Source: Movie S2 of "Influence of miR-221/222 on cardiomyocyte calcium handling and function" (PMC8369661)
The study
The authors put mimics of the microRNAs miR-221 and miR-222 into HL-1 cells and cultured neonatal mouse heart cells, and test calcium handling and spontaneous beating. The L-type calcium channel is the channel of interest.

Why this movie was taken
It is a drug test on untransfected cells from newborn wild-type C57BL/6J mice, filmed in 10 µM verapamil, an L-type calcium channel blocker; a companion movie shows the control condition. These cultures form cell clusters and contain cardiomyocytes and fibroblasts. Unstained brightfield at room temperature, single panel: no fluorescent marker, and the yellow-green tint reports nothing. Two successive periods in verapamil were recorded (about 54 s and 58 s); which one this file shows is not stated. No clock or scale bar is visible in the two frames supplied; frame interval unknown. The file has 904 frames. The large dark loop is not identified by the paper.

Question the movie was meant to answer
In verapamil, is there spontaneous contraction, where in the field, how often, and is it the same everywhere?

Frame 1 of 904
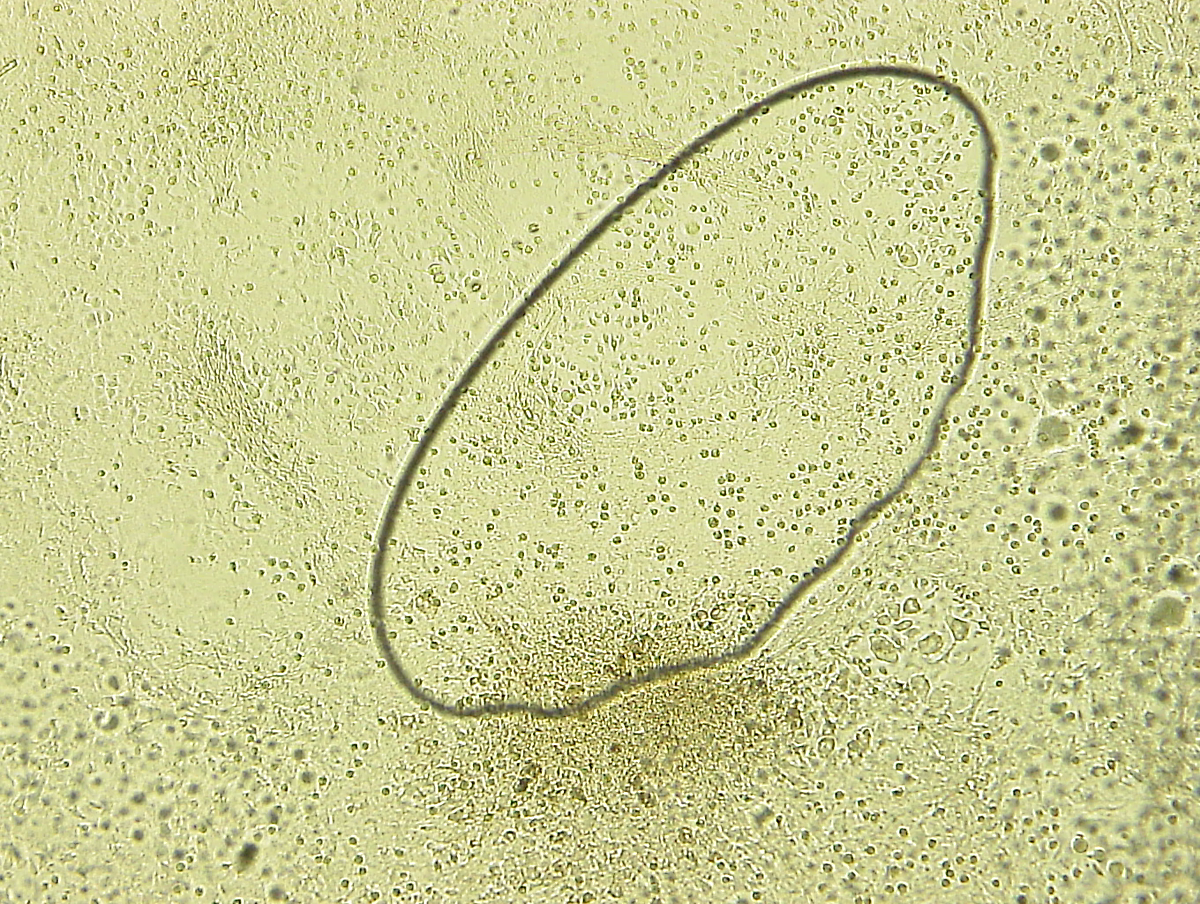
Newborn mouse heart cells are growing here as a mixed culture, in which cardiomyocytes contract and fibroblasts spread and bind them into a sheet. In such cultures, some myocytes typically depolarise on their own, and gap junctions pass the action potential to their neighbours. L-type channels then admit calcium, which triggers a larger release from the sarcoplasmic reticulum through ryanodine receptors. Calcium binding to troponin lets the myofilaments shorten, and SERCA pumping and sodium-calcium exchange allow relaxation. Verapamil at 10 µM should weaken that trigger, and in immature pacemaking cells perhaps the rhythm too. The test is whether any group still beats, and whether separate groups keep the same rhythm.

The cells are already in the drug, but one still frame cannot show whether they are beating or quiet. The culture is patchy: elongated cells form aligned strands and a thin attached layer, and a dense cluster sits at the lower edge of the dark loop, whose identity is unknown. Many small, rounded cells lie scattered among them, probably poorly attached or dying; blurred ones to the side lie outside the focal plane, perhaps floating. Without a marker, myocytes cannot be told from fibroblasts by shape alone; rhythmic shortening would identify contractile regions, although passive neighbours can be tugged along.

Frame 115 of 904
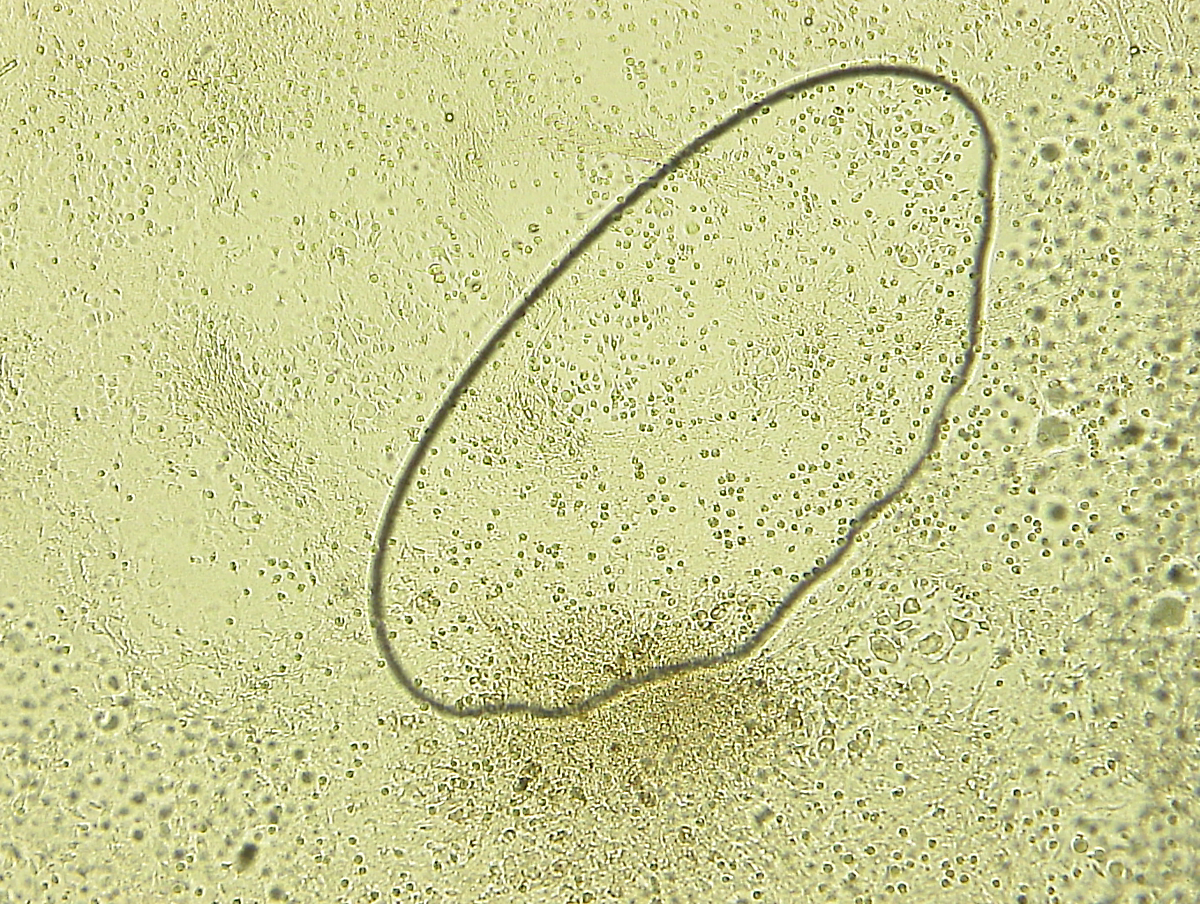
The dense cluster is already beating in verapamil. Its cells twitch inward from all sides toward its middle twice within the first half second, clearly again at about 3.7 s, and again near 6 to 6.5 s, the first of that last pair weakly; a fainter pull comes near 2 s. Times assume the file plays one of the stated periods in real time. Each pull is gone in the next distinct view, about 0.12 s later, so the visible shortening is brief, as in a myocyte twitch.

The stronger early beats are not confined to the cluster. A patch of cells on its outer side, toward the blurred cells, draws together in step with it, and cells beyond the opposite flank shift slightly too. Conduction probably still links these groups, although some neighbours may simply be tugged. The flank response is already weaker by the pair near 6 s.

L-type block has therefore not abolished calcium release here. The beats are few and uneven, with silences of up to about 2 s between even the faint ones, as if the trigger often fails. The aligned strand crossing the loop stays still. A small rounded body above the loop glides past fixed cells, carried by the medium.

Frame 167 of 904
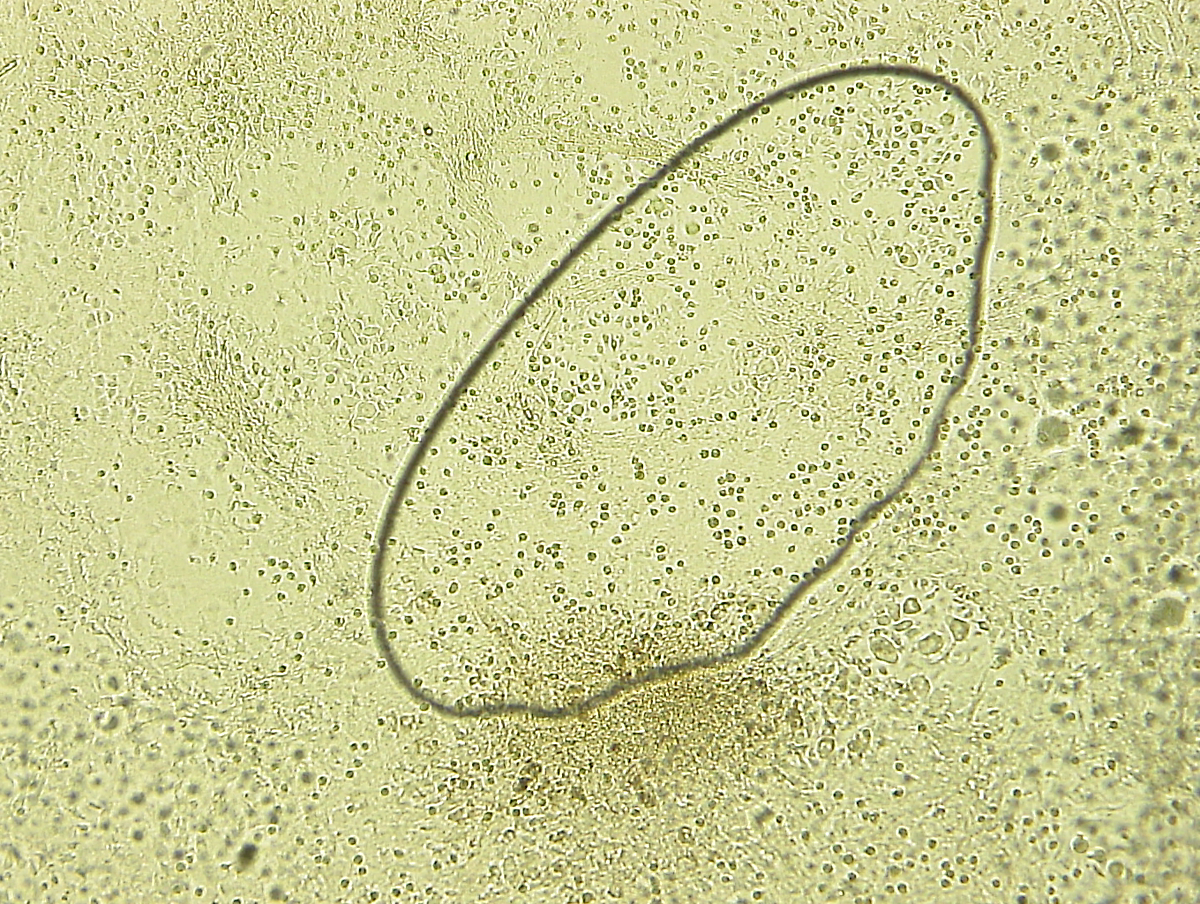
The dense cluster keeps beating, and its twitches now come in short runs. A full contraction at about 7.7 s is followed by a small one under half a second later; after a pause of more than a second, three pulls come within about half a second, the middle one the strongest. The cells return almost to rest between them, so these are separate twitches, not one prolonged contraction.

Runs with pauses between them suggest that the cluster's pacemaking myocytes still depolarise but that each excitation is less certain to produce a beat in verapamil. Reduced L-type current, delayed recovery of its channels or repeated sarcoplasmic reticulum release could all do this, and brightfield cannot choose between them.

The outer patch that earlier contracted with the cluster now barely moves at these beats, although the cluster itself pulls as hard as before. Its myocytes are probably dropping out or no longer being driven. The aligned strand crossing the loop neither shortens nor recoils, and the small loose body above the loop creeps on past stationary cells. The cells also look crisper partway through, from image refresh rather than shortening.

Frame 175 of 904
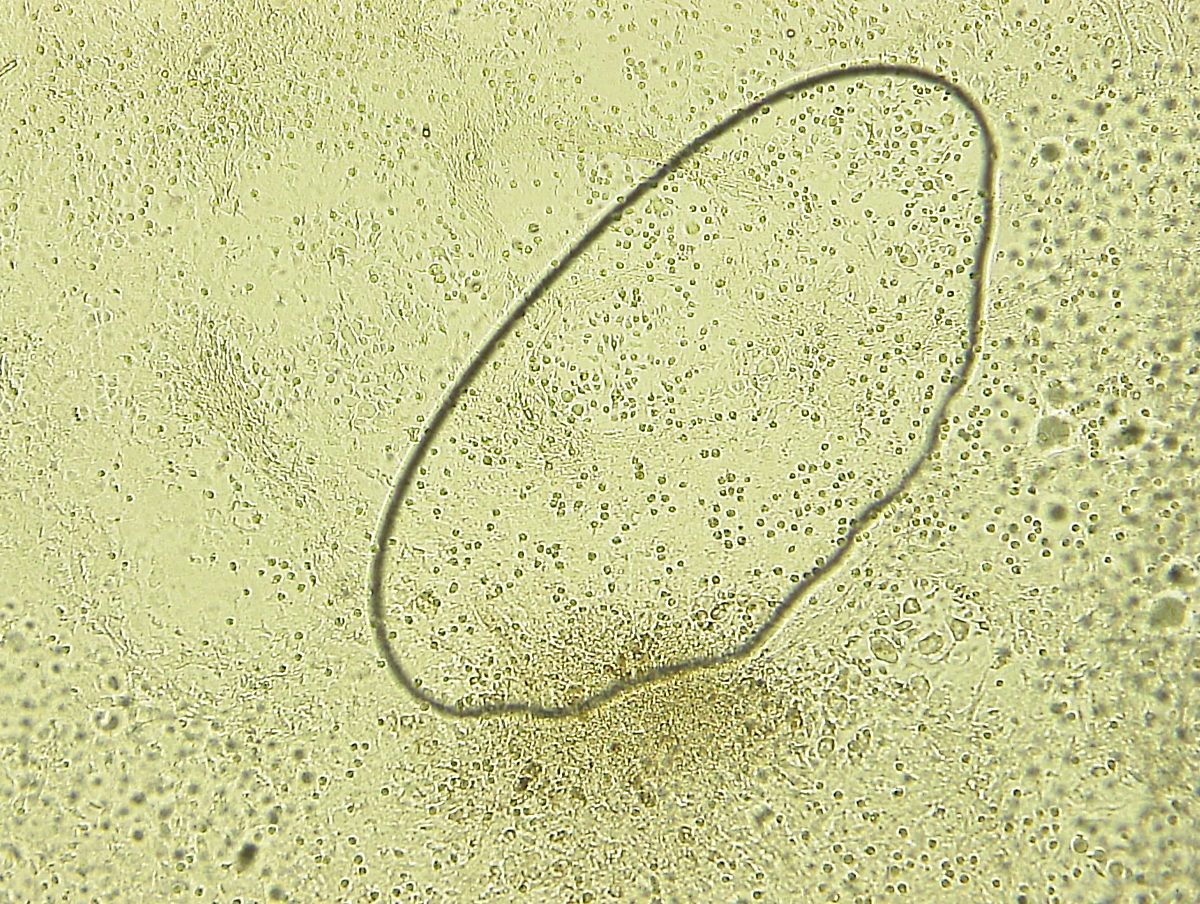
The dense cluster is resting between twitches, and every other cell group is still as well. Its last pull, a small one, came roughly half a second before this interval began, and no inward movement above flicker appears during the half second shown, in which all distinct views lie about 0.12 s apart.

This is a diastole, not arrest: calcium in the myocytes has evidently fallen far enough for the myofilaments to let go, and the next spontaneous depolarisation has not yet brought them to contract. Pauses of this length are ordinary within the cluster's uneven rhythm, so the quiet says little about how deeply verapamil is acting.

Surface texture softens and sharpens without displacement, which is compression rather than shortening. The loose body above the loop creeps slightly farther in its earlier direction, as expected of something drifting.

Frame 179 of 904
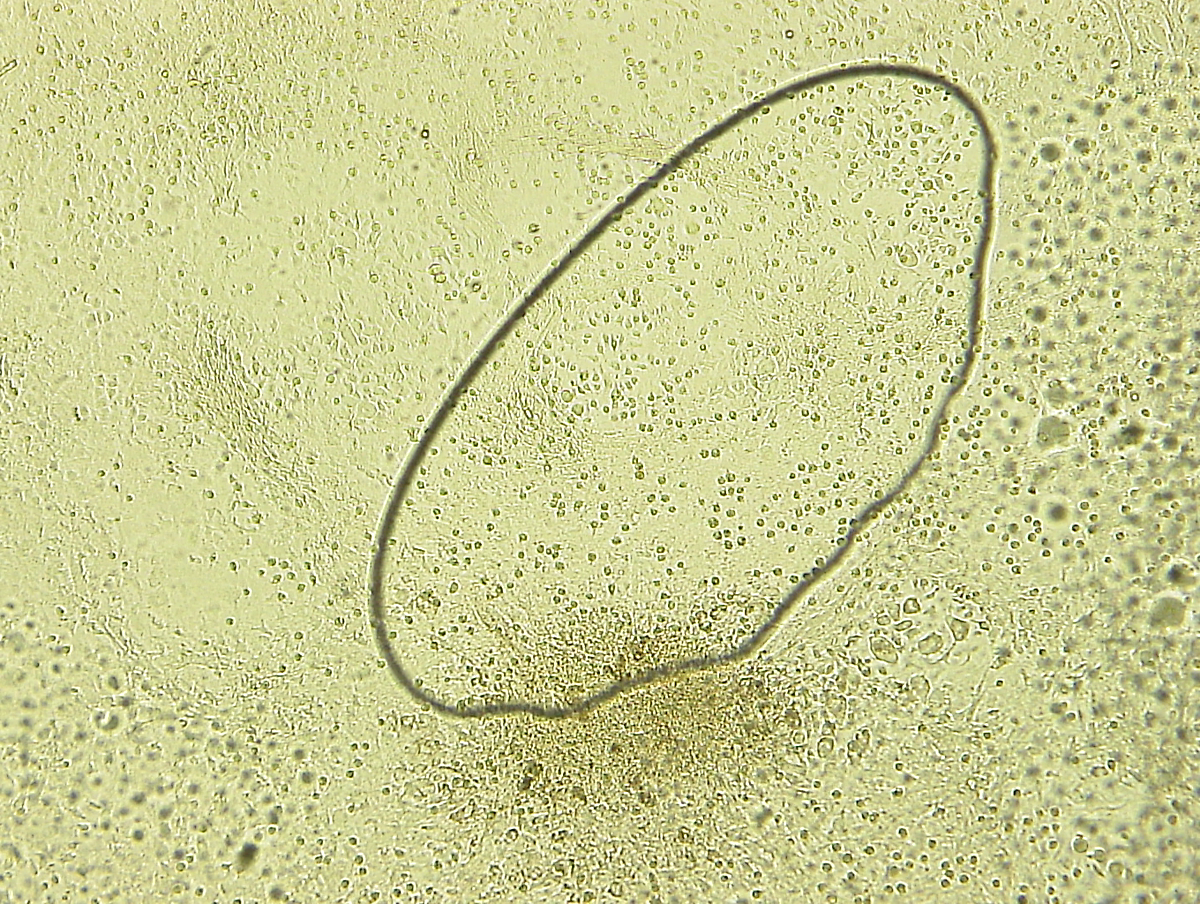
The dense cluster contracts again. Cells all round it move toward its middle, including a dark cell body on its outer flank, and the whole change happens within the final step, about 0.12 s in real time. A blurred lump beside the cluster moves far less and the loop away from the cluster holds still, so this is neither a stage shift nor compression. Movement converging from every side is what a group of myocytes shortening together should produce; drifting medium would carry things one way.

Such a fast, near-simultaneous pull implies that an action potential spreads through the cluster and triggers calcium release in many cells within one view. In verapamil the trigger could be residual L-type current, T-type channels or spontaneous sarcoplasmic reticulum release. This twitch is about as strong as the larger ones before it, so contractile strength here has not visibly run down.

The aligned strand crossing the loop shows no pull, and the outer patch that moved with the cluster at the start now hardly responds.

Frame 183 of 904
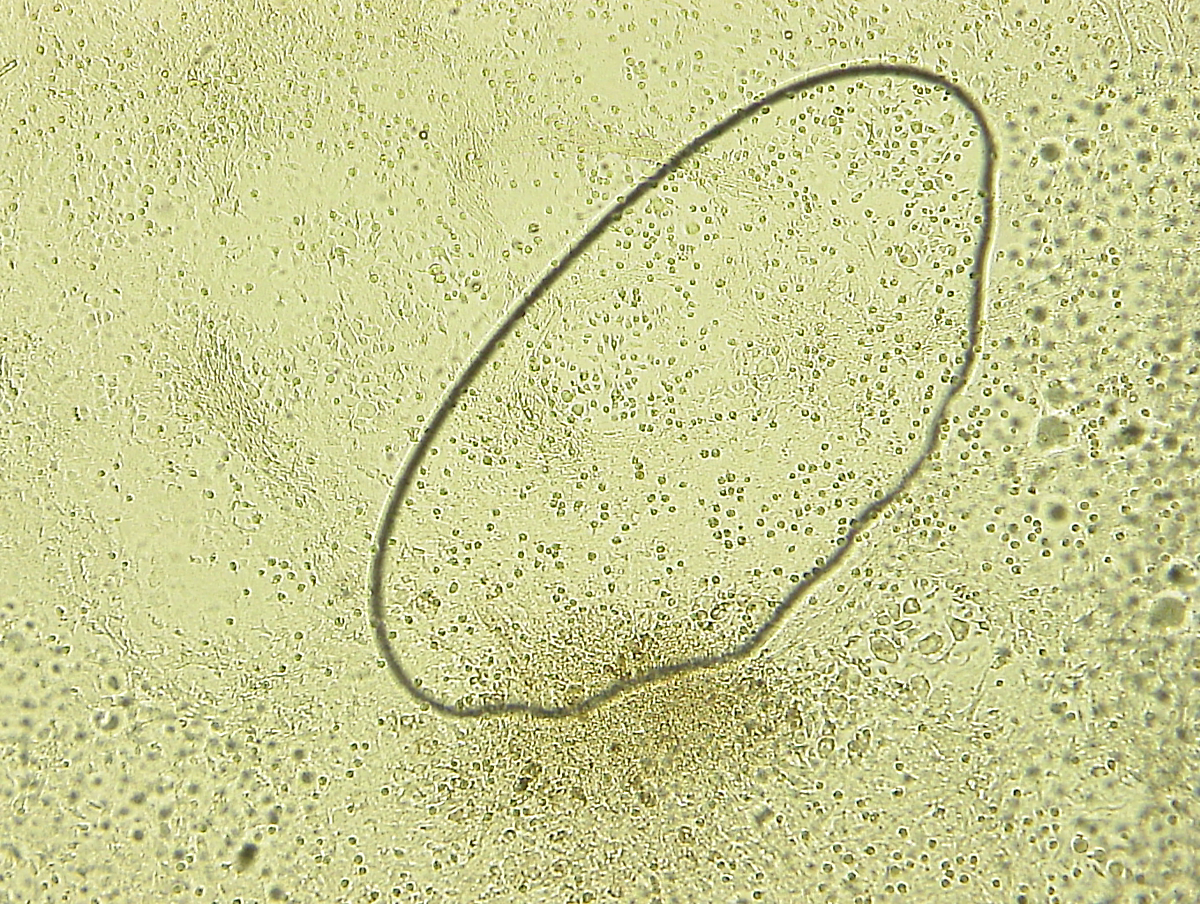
The dense cluster relaxes. The dark cell body that had been pulled toward the cluster's middle springs back outward, and cells on the opposite flank move out too, while the loop away from the cluster holds still. Nearly all of the recoil comes in the first step, so contraction and relaxation together last less than about a quarter of a second in real time: right for a myocyte twitch and far too fast for fibroblast creep.

Relaxation this quick implies that the cells are clearing calcium, probably through SERCA and sodium-calcium exchange, so the myofilaments let go and the stretched surroundings pull the cells back out. The prompt recoil resembles that of the earlier beats, so what is uneven in verapamil is when the cluster fires rather than how it relaxes.

The strand crossing the loop neither shortens nor recoils, so the beat does not reach it visibly.

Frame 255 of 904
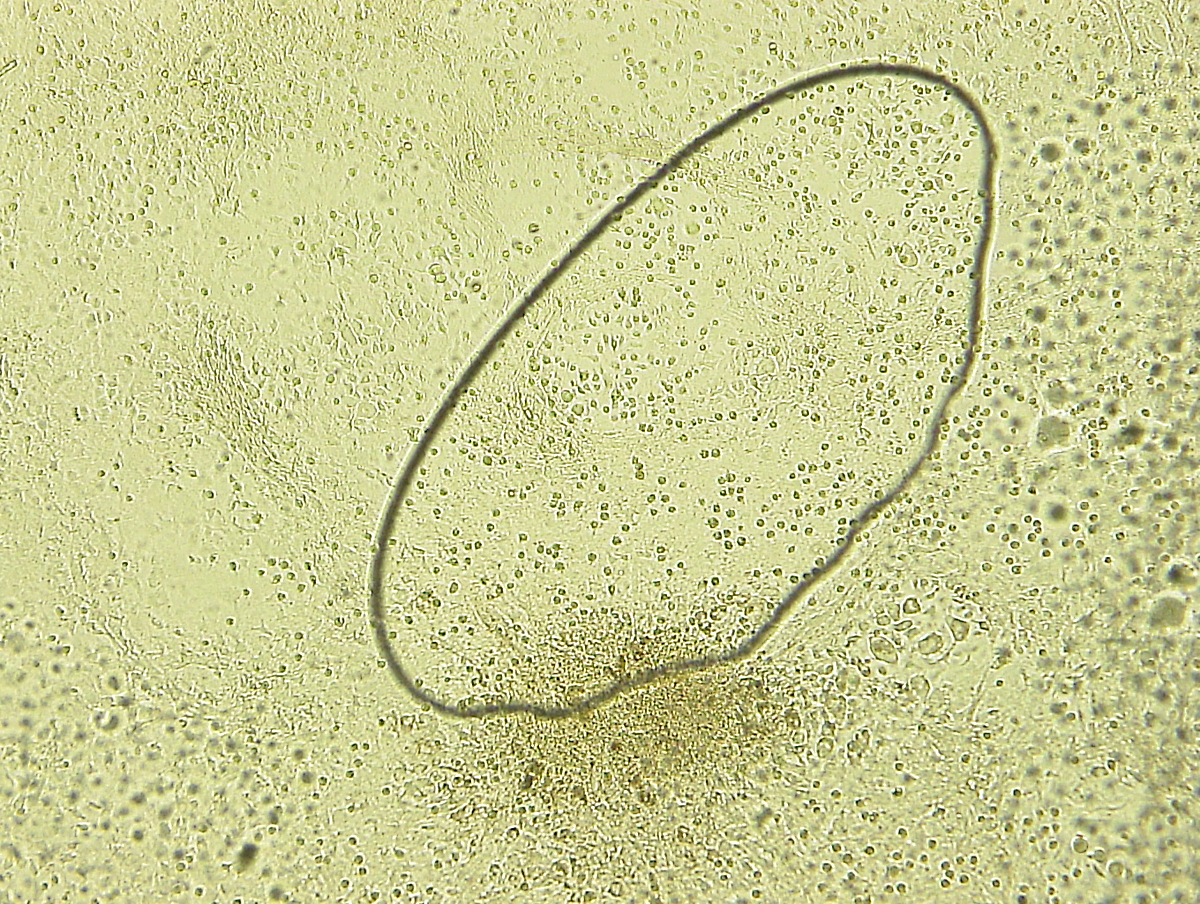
The dense cluster beats repeatedly, with six contractions in about 4.5 s of real time, and the interval ends at the peak of the sixth. The gaps range from about 0.4 to 1.5 s. Every pull points toward the same centre, so one coupled group of myocytes is being activated again and again, and enough calcium still reaches their myofilaments despite the drug.

The pulls tend to grow through the interval, and the last moves the cells more than twice as far as the first. Some of that may come from where each view happens to fall in a brief twitch, but a trend over six beats could mean that the sarcoplasmic reticulum refills with repeated activity or that more myocytes join in.

The aligned strand crossing the loop and the scattered rounded cells stay still. The outer patch now shifts only faintly at each beat, so contraction is effectively limited to the cluster. The loose body above the loop keeps drifting past it, roughly parallel to its edge, independently of the beat.

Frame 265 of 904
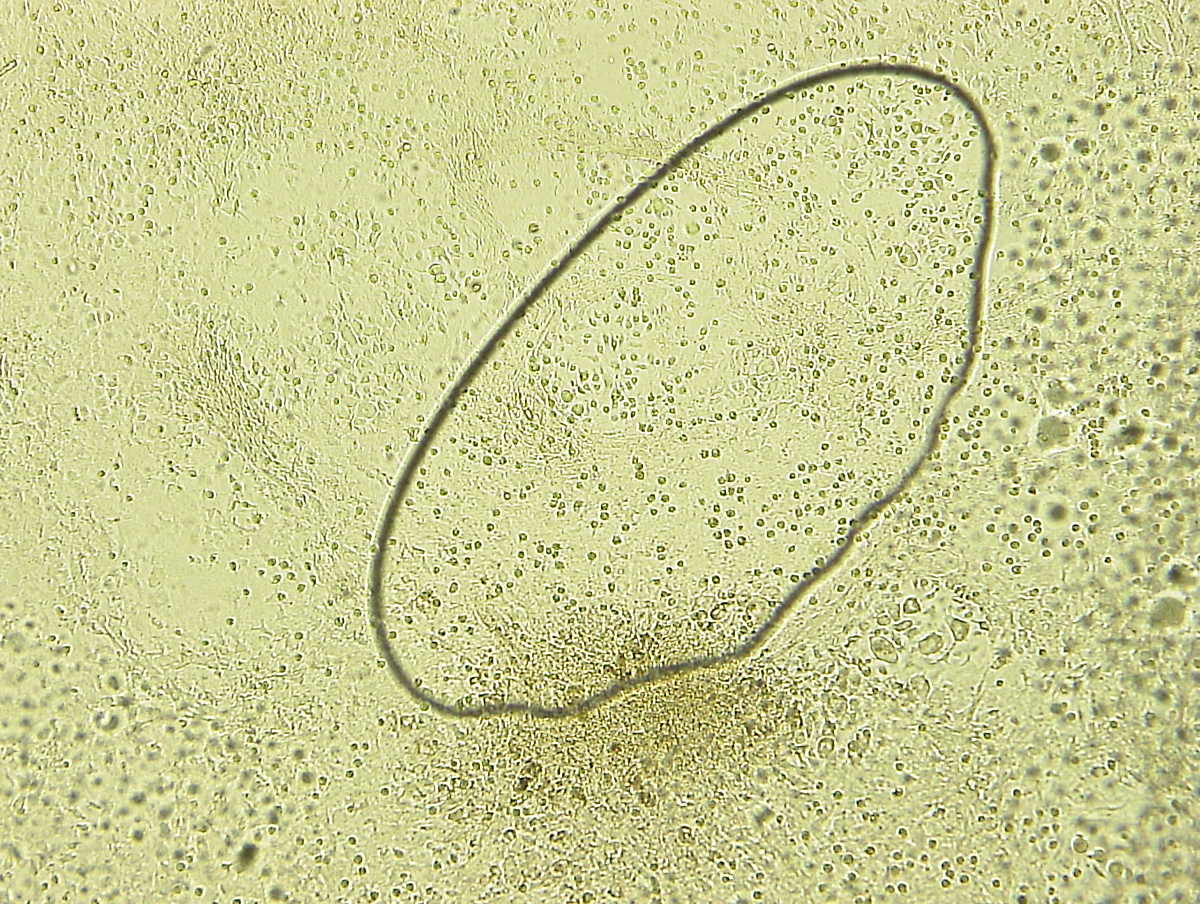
The dense cluster relaxes from a strong contraction, gives one much smaller twitch and then rests. The dark cell body on its outer flank moves back outward in the first step; about 0.25 s after the peak the cells pull in again by roughly a fifth as much, and they let go at once.

The weak second pull so soon after a strong one is what incomplete recovery would give: calcium channels and ryanodine receptors have had little time to reset, and the sarcoplasmic reticulum little time to refill. It could also be a full twitch caught near its start or end, since views are about 0.12 s apart. Either way the myocytes are activated twice in quick succession, so the cluster can fire fast for a moment even in verapamil.

The aligned strand crossing the loop shows no pull at either event.

